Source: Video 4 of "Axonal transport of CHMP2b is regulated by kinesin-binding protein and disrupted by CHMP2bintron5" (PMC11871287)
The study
The authors use live imaging of cultured rat hippocampal neurons to follow how CHMP2b, a protein of the endolysosomal degradation pathway, moves in axons, and compare the wild-type protein with CHMP2b-intron5, a C-terminally truncated form that causes frontotemporal dementia, with and without raised neuronal activity.

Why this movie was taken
It shows the mutant under raised activity. Neurons at 14 days in vitro express EGFP-CHMP2b-intron5 (single channel, shown in grey; bright puncta are the tagged protein) and were treated for 2 h with bicuculline and 4-aminopyridine (BIC/4AP) to elicit firing. A companion movie shows the vehicle (DMSO) control. Axons were imaged by spinning-disk confocal about 100-300 µm from the cell body; the direction of the cell body is not marked in the frames. One panel, one frame every 4 s for 4 min, played at 10 fps; printed clock in min:s. No scale bar is visible.

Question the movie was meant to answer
How do EGFP-CHMP2b-intron5 puncta behave in the axon over 4 min after BIC/4AP treatment?

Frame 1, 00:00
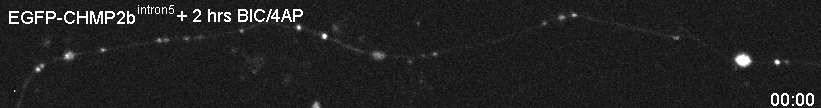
This is a stretch of axon from a cultured hippocampal neuron, a route that endosomes travel along microtubules: kinesins generally carry cargo outward and dynein carries it back toward the lysosome-rich cell body. CHMP2b normally joins ESCRT-III polymers that bud and cut vesicles into endosomes, sorting membrane proteins for degradation, and the ATPase Vps4 then strips the polymers off. The intron5 form lacks the C-terminal region that binds Vps4, so it is expected to linger on membranes. Bicuculline blocks GABA-A inhibition and 4AP blocks potassium channels, so two hours of both should drive firing and synaptic vesicle turnover. In related work, activity mobilises the early ESCRT protein Hrs in axons; the test here is whether the mutant CHMP2b puncta travel under the same demand.

At the start, the mutant protein is concentrated in discrete puncta along the axon, with only faint signal between them. Most are small, including the two compact, well-separated ones in the close-up, while a few dimmer, broader patches may be varicosities. One much larger, intense body has smaller puncta beside it, and could be clustered or swollen endosomes, or aggregated protein; without a second marker these cannot be told apart. A single frame cannot show which puncta are moving.

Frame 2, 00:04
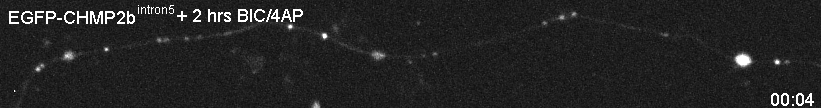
At least some of the mutant puncta are mobile: within 4 s, one of the two compact puncta in the close-up travels about two of its own diameters along the axon. Its neighbour stays in place, so the gap between them widens and drift of the whole axon is ruled out. A fainter punctum further along, on the side of the large bright body, shifts the same way, away from that body. The largest step is made by another punctum, between the pair and the broad patch at the far end: it moves about three diameters toward that patch and is dim and stretched, as expected for movement within an exposure. The punctum nearest the patch shifts slightly the other way. Steps this long that follow the axon are probably made by motors on microtubules rather than by diffusion, but kinesin and dynein cannot be told apart without knowing where the cell body lies.

The rest of the mutant protein holds its position, including the large body, the puncta beside it and the broader patches. CHMP2b-intron5 on a carrier therefore does not by itself prevent movement. One interval cannot show whether these runs persist, pause or reverse, or whether activity caused them.

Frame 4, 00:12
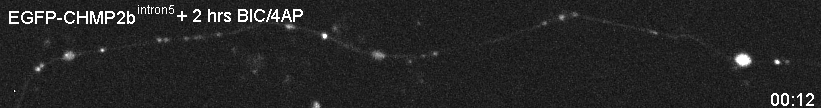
The mutant's carriers are moving in short bouts, with pauses and reversals. The mobile punctum of the original pair goes slightly farther from its stationary neighbour, then shifts back by less than its own width and looks dimmer and elongated, so its earlier run has stalled. A punctum near the broad patch at the far end from the large body makes a clearer reversal: it runs toward the patch for one interval, then backtracks about halfway. The faint punctum on the large body's side pauses for 4 s, then moves farther away from the body, while another faint one creeps the same way.

Such switching probably reflects opposing kinesin and dynein on one carrier, or brief detachment. Elongation could be movement during the exposure, membrane stretching or loss of focus.

The large body, the two puncta beside it and most other puncta stay put. Attachment to non-moving structures or too few engaged motors could explain this; these frames cannot decide.

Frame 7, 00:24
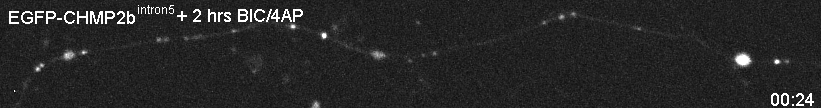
The mutant protein's carriers now make longer runs both ways along the same axon. The punctum near the far broad patch runs toward it, backtracks, then makes a run of about three diameters that brings it close to the patch without merging; its elongated shape during these bouts fits movement within an exposure. The faint punctum on the large body's side keeps going away from the body for two intervals, then pauses. Another small punctum, between the far patch and the original pair, instead jumps more than three diameters toward the large body in one interval, slips back slightly and stalls.

Axonal microtubules are known to point plus-end outward, so opposite runs probably mean that both kinesin and dynein can move mutant-bearing carriers.

The original pair's mobile member is compact again and barely moves. The far patch stays put, with a brighter spot inside; it may be a varicosity holding both diffuse protein and an endosome, though no marker confirms this. The large body and most other puncta remain parked.

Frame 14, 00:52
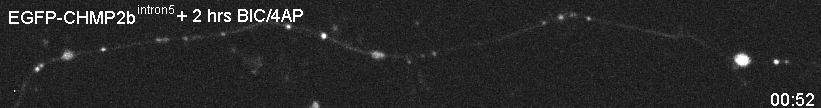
The mutant's mobile carriers keep being driven, but most shuttle over short stretches of axon. The punctum beside the far patch waits there, stretching and rounding up, runs about four diameters outward by 00:36, is back beside the patch by 00:40, then leaves again between 00:48 and 00:52. The patch is therefore a place it repeatedly stops at and leaves. The punctum between that patch and the original pair swings back and forth repeatedly, and the pair's mobile member drifts away from its neighbour and partly returns.

The faint punctum that was moving away from the large body does gain ground. It covers five to six diameters in the interval to 00:32, the fastest step so far, and meets the small parked cluster by 00:40, where the nearest spot brightens. By 00:48 a punctum lies outside the cluster on the large body's side and the spot has dimmed; by 00:52 it is moving back in. This fits brief overlap or tethering better than lasting fusion, though whether the same carrier emerged is uncertain.

Such reversals probably reflect poorly coordinated opposing motors. The large body, its two neighbours and most puncta remain parked.

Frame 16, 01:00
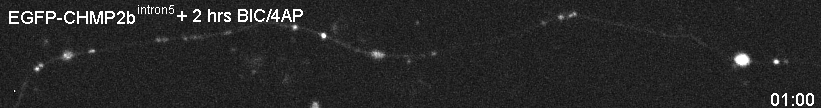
The mutant's carriers still reverse rather than travel. The punctum that had just left the far patch runs most of the way back in 4 s, stretching along the axon, then stalls just short of the patch and edges outward. Its departure was therefore another excursion, not the start of sustained transport. The punctum between the patch and the original pair, and the pair's mobile member, both move toward the patch and then swing back past their 00:52 positions. The pair's other member stays fixed, so these are movements along the axon, probably from alternating motor engagement; their matching direction may be coincidence.

At the parked cluster, the outlying punctum rejoins it and overlaps an elongated bright spot at 00:56. By 01:00 two adjacent spots can be seen there, which again favours close contact or passing over fusion, although their identities are uncertain.

The large body, its neighbours and the broad patches remain parked.

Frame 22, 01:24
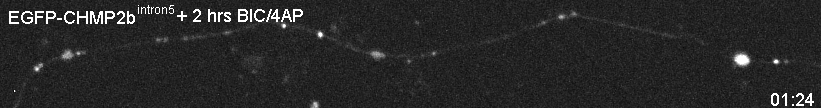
The pair's brighter member, fixed until now, begins to move, so being parked can be a reversible state even for a mutant-bearing carrier. It holds through 01:12, shifts almost its own width toward the large body at 01:16, then steps back past its old position. Its partner first creeps toward it, then runs nearly four diameters the other way between 01:12 and 01:16 and stops. Because the two move in opposite directions in that interval, axon drift cannot explain it; each carrier probably has its own motors and tethers.

The punctum between the far patch and the pair makes a longer excursion, running toward the patch until 01:12, then returning in stages to about its 01:00 position. The one beside the patch keeps shuttling and ends next to it. Motors thus still drive these carriers, but opposing runs largely cancel.

In the small cluster, the extra signal leaves the spot nearest the large body and appears on the far side of the middle spot by 01:04, spreads toward the last spot at 01:12, then draws back against the middle one. A carrier has probably slipped past two parked spots and turned back, while the spots themselves hold their positions. The large body, its neighbours and the patches stay parked, perhaps more firmly held.

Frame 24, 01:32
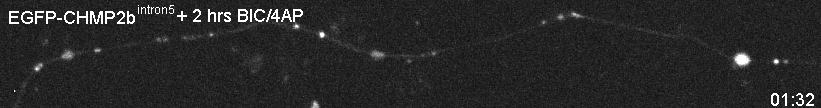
The mutant's carriers set off on opposing runs again, and two of them keep one direction for the full 8 s. The punctum beside the far patch leaves toward the large body in two similar steps, while the one between patch and pair advances toward the patch at a similar pace, so they converge. Opposite movement at the same time on one axon again argues for separate motor control on each carrier. These steady steps look like brief processive runs, but both carriers have reversed before.

The pair's dimmer member pauses until 01:28, then runs about two and a half diameters toward its partner, retracing more than half of its 01:12-01:16 run. The brighter partner shifts less than half its width, as if still loosely tethered.

In the small cluster, the spot nearest the large body brightens to about twice its earlier signal, then stretches along the axon toward that body, perhaps the carrier coming back over it and starting out the other side. The large body, its neighbours and the broad patches stay parked.

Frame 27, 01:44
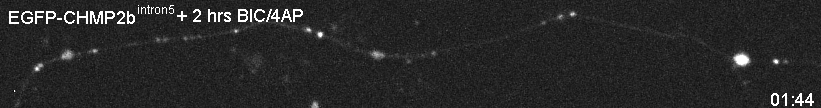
Both carriers that had been converging now turn back, so even their 8 s runs were excursions for the mutant's cargo. The punctum beside the far patch returns almost to it by 01:36, then creeps outward again to near its 01:32 position. The one between patch and pair runs toward the pair, stretched at first, then slows and stalls by 01:44.

The pair's dimmer member keeps one direction for all three intervals, slowing in the last, while its brighter partner shifts less than half its width toward it. The gap shrinks by more than half, but they stay separate, so there is no sign of fusion. The slow approach probably reflects intermittent motor pulling.

The stretched spot in the small cluster was probably two overlapping carriers: one stands clear toward the large body at 01:36, dims and elongates, then is gone by 01:44 as the spot it left brightens. It has most likely returned, though loss of focus is possible. The large body, its neighbours and the patches remain parked.

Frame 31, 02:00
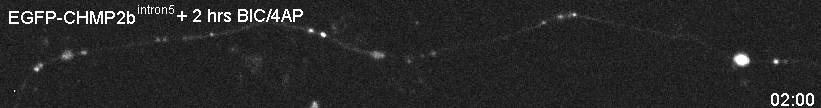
The mutant's carriers stay motile but gain little ground, except for the punctum between the far patch and the pair, which leaves its stall and advances about five of its own diameters toward the patch. It does so in uneven steps, with a small backtrack at 01:52, as if one motor type dominates for a while against continued opposition.

The punctum beside the patch shuttles toward, away and back, its largest step covering about four diameters by 01:56, when it almost touches the patch. The two reverse together until 01:56, then differ, while neighbouring parked puncta stay fixed, so axon drift is not the cause.

The pair does not keep converging: the dimmer member backs off, returns and stalls, while the brighter one moves roughly its own width toward the large body, then partly back. Its tether has probably loosened again.

In the small cluster, brightness shifts between neighbouring spots and back, perhaps a carrier passing between them or focus changes. The large body and patches remain parked.

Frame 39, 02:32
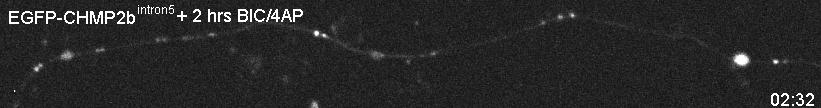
Two mutant-bearing carriers in the pair now meet and probably pass each other. The dimmer member first backs away, then runs about three diameters to its brighter partner between 02:12 and 02:16. The two appear as one larger, brighter spot until at least 02:28. By 02:32 a dim, slightly stretched punctum sits on the partner's other side, toward the large body. Overlap below the resolution limit, perhaps with brief tethering, followed by release explains this better than complete fusion, though exchange or splitting of membrane cannot be excluded. Passing would fit carriers using separate microtubules. The brighter partner meanwhile creeps about its own width toward the far patch.

The punctum beside that patch runs about six diameters outward by 02:12, nearly five of them in the last 4 s, then returns in three steps until it is beside the patch again at 02:24. At 02:28 it jumps about three diameters outward and stalls. The one between patch and pair makes a brief excursion toward the pair at 02:16 and returns, so opposing runs still largely cancel. The large body, its neighbours, the patches and the small cluster remain parked.

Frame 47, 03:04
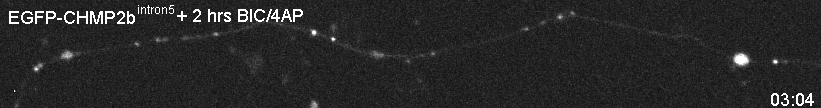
The mutant-bearing carriers in the pair appear to keep their identities through repeated contact: the dimmer one rejoins its partner at 02:36, stands clear at 02:40-02:44, overlaps again at 02:48-02:52, then departs toward the large body, leaving a gap of several diameters by 03:04. After parting, each is within roughly 10% of its brightness just before they met, about what other puncta on this axon lose to bleaching. This further weakens complete fusion or a large exchange of tagged protein; brief tethering or overlap on neighbouring tracks is more likely. The brighter partner barely shifts, so the departing carrier's motors are not visibly dragging it along.

The punctum beside the far patch makes its longest excursion yet, advancing about ten diameters outward between 02:36 and 03:00 with a slow phase, then backtracking by 03:04. One motor type can therefore dominate for over 20 s before opposition returns. The punctum between patch and pair only jitters.

In the small cluster, the spot nearest the large body loses about half its signal by 02:56, and a punctum appears beyond the opposite end by 03:04. A carrier that had been resting on that spot probably left through the cluster, though its identity is uncertain. The large body, its neighbours and the patches stay parked.

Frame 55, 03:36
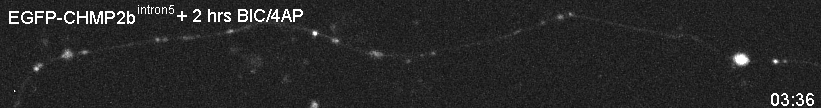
The mutant's longest excursion is now almost entirely undone. The carrier that had run about ten diameters out from the far patch holds until 03:08, moves back in bouts with a small outward slip at 03:20, then covers its longest stretch after 03:28 and ends just short of the patch. One motor type probably dominated on the way out and the opposite type on the way back, although a change in track or tether could also contribute.

The carrier between patch and pair first moves toward the patch, then turns at about 03:20 and runs toward the pair, so the two carriers separate at the end, again under independent control. The pair's dimmer member moves about two diameters farther from its fixed partner, then drifts partly back without touching it.

The punctum that emerged from the small cluster reverses most often: it is out at 03:20, back near the cluster at 03:24, out at 03:28, stretched and close to the cluster at 03:32, and outward again by 03:36, with about four diameters between turns. Reversals at nearly every image mean that some turns may be too quick to be seen at this interval. The large body, its neighbours and the patches remain parked.

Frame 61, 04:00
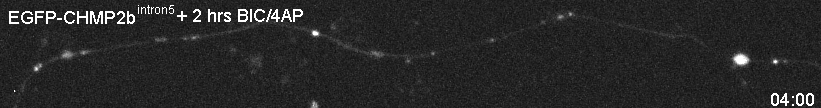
The mutant's carriers end the movie as they began, driven by motors but mostly reversing. The one beside the far patch stretches away from it, returns to overlap the patch at 03:56, then leaves again, finishing where it stood at 03:36. The pair's dimmer member approaches its fixed partner in four steps and overlaps it from 03:52. By 04:00 the joint spot is elongated along the axon, so the two may be separating again, as they did before.

Two carriers gain ground. The one between patch and pair jitters until 03:48, then runs about seven diameters toward the patch, slowing at each step. The small-cluster carrier moves several diameters away from the large body, with one backtrack. One motor type probably dominates these runs.

The large body, its neighbours and the patches never left their places. On this axon, CHMP2b-intron5 after BIC/4AP is thus mostly parked, with a mobile minority that shuttles. Whether activity changed this needs the DMSO control, and any mutant defect needs wild type.

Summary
Axonal endosomes are carried by kinesin and dynein on microtubules, and ESCRT-III containing CHMP2b normally helps sort their cargo for degradation. Here CHMP2b-intron5 sits in discrete puncta, most of which stay parked for all 4 minutes, as do the large bright body and the broad patches. A mobile minority, four small puncta, starts running within the first 4 s and shows movement both ways along the axon by 00:12; a fifth, the pair's brighter member, only shifts locally after 01:12. Carriers pause, reverse and move independently, probably because opposing motors alternate. The one beside the far patch travels about ten diameters out (02:36-03:00), then loses nearly all of it by 03:36.

Two puncta overlap and separate repeatedly after 02:16, and overlap again from 03:52. Some movement does add up. A faint punctum between the large body and the small cluster reaches the cluster by about 00:40, backs out, and returns by 00:56. Extra signal then shifts among the parked spots for about two minutes, until the nearest spot dims by 02:56 and a punctum leaves the opposite side by 03:04. If this is one carrier, its net travel is close to forty diameters, the largest in the movie. The punctum between far patch and pair ends about nine diameters closer to the patch.

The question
After BIC/4AP, EGFP-CHMP2b-intron5 puncta on this axon are mostly stationary, with a few that shuttle in both directions; long runs are uncommon and often undone. The movie answers the descriptive question clearly. Parked puncta are shown by comparing 00:00 with 04:00, opposing movement by 00:24 and 01:24-01:32, and the long excursion and its reversal by 02:36-03:36. Non-processive bidirectional movement is also reported for the early ESCRT protein Hrs in axons, where activity raises motility (PMC9152131). In dendrites of cortical neurons, mutant CHMP2B puncta were almost all immobile (PMC6262218), so the mobile minority here shows that the mutant protein does not always stop its carrier.

It only partly addresses the wider study. In the DMSO companion movie, small mutant puncta also shuttle between parked ones, so the shuttling does not require BIC/4AP. The wild-type BIC/4AP movie shows several carriers with sustained drifts as well as wobbling. One axon per condition cannot give a population fraction or show whether firing changes motility or the mutation impairs the response; that needs counts over many axons. Direction relative to the cell body is unknown.

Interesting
1. Carriers meet, overlap and separate (02:16-03:04). Separation is fairly certain, and each punctum emerges about as bright as it entered, but which one emerges is less sure. This could be passing on neighbouring tracks, tethering, or brief fusion with little exchange. Photoconverting one carrier and imaging both at high resolution would test for transferred protein.

2. Carriers stop or turn at the far patch and small cluster (00:24-00:32, 00:40, 00:56, 03:56). These may be presynaptic boutons or sites where microtubules end or motors detach. I am moderately sure of the stops, but unsure of the sites' identity. Synaptophysin and microtubule plus-end markers, with dwell times compared between marked sites and bare axon, would test this.

3. The large body stays fixed while small carriers move. It could be an aggregate, a stalled degradative compartment or a swelling; its immobility is certain, its nature is not. FRAP would test protein exchange, and Rab7, LAMP1 and p62 labelling or correlative electron microscopy would identify it. Its frequency with wild-type CHMP2b would show whether it is linked to the mutant.

